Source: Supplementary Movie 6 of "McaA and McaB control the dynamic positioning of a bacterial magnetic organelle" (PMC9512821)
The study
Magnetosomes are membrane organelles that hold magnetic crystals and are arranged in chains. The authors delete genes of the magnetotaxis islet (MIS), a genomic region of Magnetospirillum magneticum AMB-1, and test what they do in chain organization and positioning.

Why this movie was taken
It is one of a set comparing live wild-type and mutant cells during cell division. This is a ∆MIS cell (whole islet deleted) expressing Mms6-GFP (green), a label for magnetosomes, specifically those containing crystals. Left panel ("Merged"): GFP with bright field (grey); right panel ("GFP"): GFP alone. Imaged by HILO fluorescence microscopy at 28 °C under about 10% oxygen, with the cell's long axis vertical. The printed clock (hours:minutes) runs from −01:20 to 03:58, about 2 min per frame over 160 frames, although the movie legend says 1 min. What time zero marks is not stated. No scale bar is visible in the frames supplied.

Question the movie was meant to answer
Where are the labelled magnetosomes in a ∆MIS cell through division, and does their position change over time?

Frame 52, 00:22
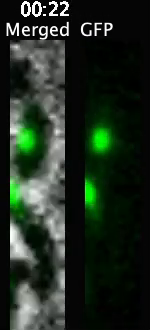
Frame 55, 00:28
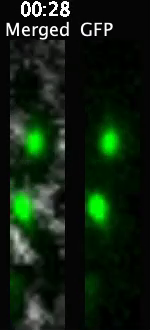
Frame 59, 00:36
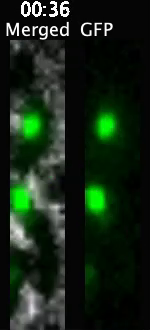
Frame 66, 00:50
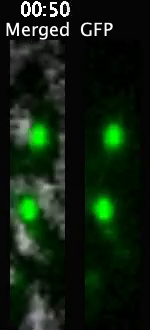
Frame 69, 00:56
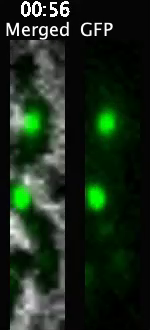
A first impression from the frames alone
Both groups may settle at the inner bend of their cell rather than at geometric midcell. Seen: after the split, the upper group starts on the division side of the bright concave notch in its cell, and the lower group starts above the notch in its own. They move in opposite directions, and by about 03:20-03:58 each lies almost level with its notch. Their endpoints look inconsistent if judged by cell length: about a quarter from the outer pole in the upper daughter and about a third from the new pole in the lower. They look alike if judged by curvature. Established: in a related magnetospirillum MamY places the chain along the inner curve. Inference: a compact cluster freed from its axial hold could slide until it reaches the strongest inner curvature. This would explain both the slide past midcell and the stop short of it, without an active centring system. The crop and coarse outline make the apex position approximate.

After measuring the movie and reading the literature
Magnet clusters at the bend, or just midcell?
After one mutant magnetic bacterium divides, its two clusters of magnetic organelles lie on the inner side of each bent daughter, but a longer uncropped recording of the same cell shows the lower cluster reaching midcell, which is also where that daughter bends, so the movie cannot tell which of the two sets the stopping place.

The test this claim needs, cells whose bend and midcell are at different, well-located places, could not be made: only three ∆MIS cells were measurable, and none separates the two. The first reader proposed that both magnetosome clusters, moving in opposite directions after division, stop at the inner bend rather than at midcell.

The useful find is that Movie 6 is a crop of long Movie 9: spot separation matches at an offset of 255 frames (r = 0.999). That gives whole outlines and three more hours, though it is not an independent repeat.

Seen. Near the end of Movie 6 both clusters lie within a few pixels of the bright notch. The notch is a pocket between touching cells, and the lower cluster later passes it by 10-14 px. The puzzle of a lower cluster halting a third of the way from the new pole came from the crop: it was at 0.44 of length when Movie 6 ended, reached 0.52 about 40 minutes later and stayed at 0.46-0.53. That is midcell, and in late frames it is also the curvature maximum (0.47-0.55), so this cell cannot decide.

The upper cluster stayed at 0.40-0.47 from the old pole for about 2.4 hours, then shifted to about 0.34. This counts against simple centring. Whether its bend is there is unclear: 5 of the last 6 centreline estimates say yes, the outer edge says no, and neighbours touch both ends. In a third cell the cluster is near midcell (0.51-0.55) and slightly off the curvature peak.

What holds in 3 of 3 cells is the side: all clusters lie on the concave side, and the direction reverses in the oppositely bent third cell, so a channel offset is not the cause. Near midcell holds in 2 of 3.

The source paper already reports inner-curve attachment, its loss in ∆mamY∆MIS, and migration to the daughter centres, and shows this cell in Fig. 8b. MSR-1 work describes MamK-dependent movement to midcell, and a 2026 model applies this to cells lacking McaAB.

My reading, about 60%: movement to midcell along the inner membrane in cells that bend near their middle. Capture by the bend remains at about 25%: the lower cluster slowed when level with the notch and ended at maximal curvature. The cause is untested here. Nothing is claimed beyond these three cells; many isolated ∆MIS cells with off-centre bends would settle it.

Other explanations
1. Axial capture by the strongest inner bend (first reader), about 25%. FOR: the lower cluster slows and ends within about 0.06 of the curvature maximum; in 5 of the last 6 windows the upper apex estimate lies within 0.04 of the cluster. AGAINST: the lower endpoint 'a third from the new pole' came from the crop (0.44 at the end of Movie 6, then 0.46-0.53); the upper outer-edge bow peaks 15-20 px away from the cluster; in the third cell the cluster is 12-18 rows from the curvature peak sampled at y 125 (the peak was sampled only every 15 rows).
2. The notch match is coincidence with a bright pocket between cells: likely (about 80%) for the notch itself, since the lower cluster passes it.
3. Channel offset explains the concave side: under 10%, because the sign reverses in the third cell. The registration test gave only shallow optima of a few px.
4. The upper cluster's shift reflects pole misplacement, crowding by neighbours or random motion of an aggregate: plausible (about 50% for that cell). The raw cluster y also shifts (70.6 to 62.1, frames 388-400), so it is not only pole error.
5. Magnetic attraction between clusters in neighbouring cells: not tested.

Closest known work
Nearest: PMC9512821 (source, opened): the same cell; inner-curve attachment and migration to the middle reported; axial position against the curvature peak not found there.
PMC5059902 (MSR-1 MamK treadmilling, passages opened): same new-pole-to-midcell motion, first speeding up then slowing; passages read do not test curvature as an axial cue.
PMC13170167 (McaA-McaB, 2026, passages opened): model in which without McaAB unidirectional MamK pushes magnetosomes to midcell along the positive curvature; no apex test in the passages read.
PMC12713370 (Mad28, passages opened): in RS-1, signal in the 'central, highly curved region of the concave face', where centre and bend coincide as here; other protein and organism.
PMC6817358 (MamY): not openable; known only through citing papers.
Left as new: only an untested possibility, plus one cell's off-centre cluster.

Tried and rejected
GFP template matching between Movies 6 and 9 (ambiguous) was replaced by spot separation. Outer-edge curvature gave an unstable upper apex and end bias. The automatic centreline ran into neighbouring cells at the upper daughter's poles until late; its fractions were replaced by poles from bright-field maxima, whose old-pole position still varies by about 10 px. Registration by faint GFP was poorly defined. ∆mcaA movies were not usable for curvature. Not run: curvature in many isolated ∆MIS cells, ∆MIS∆mamY cells, or straightened cells; no such recordings are supplied. No statistics with 3 cells.

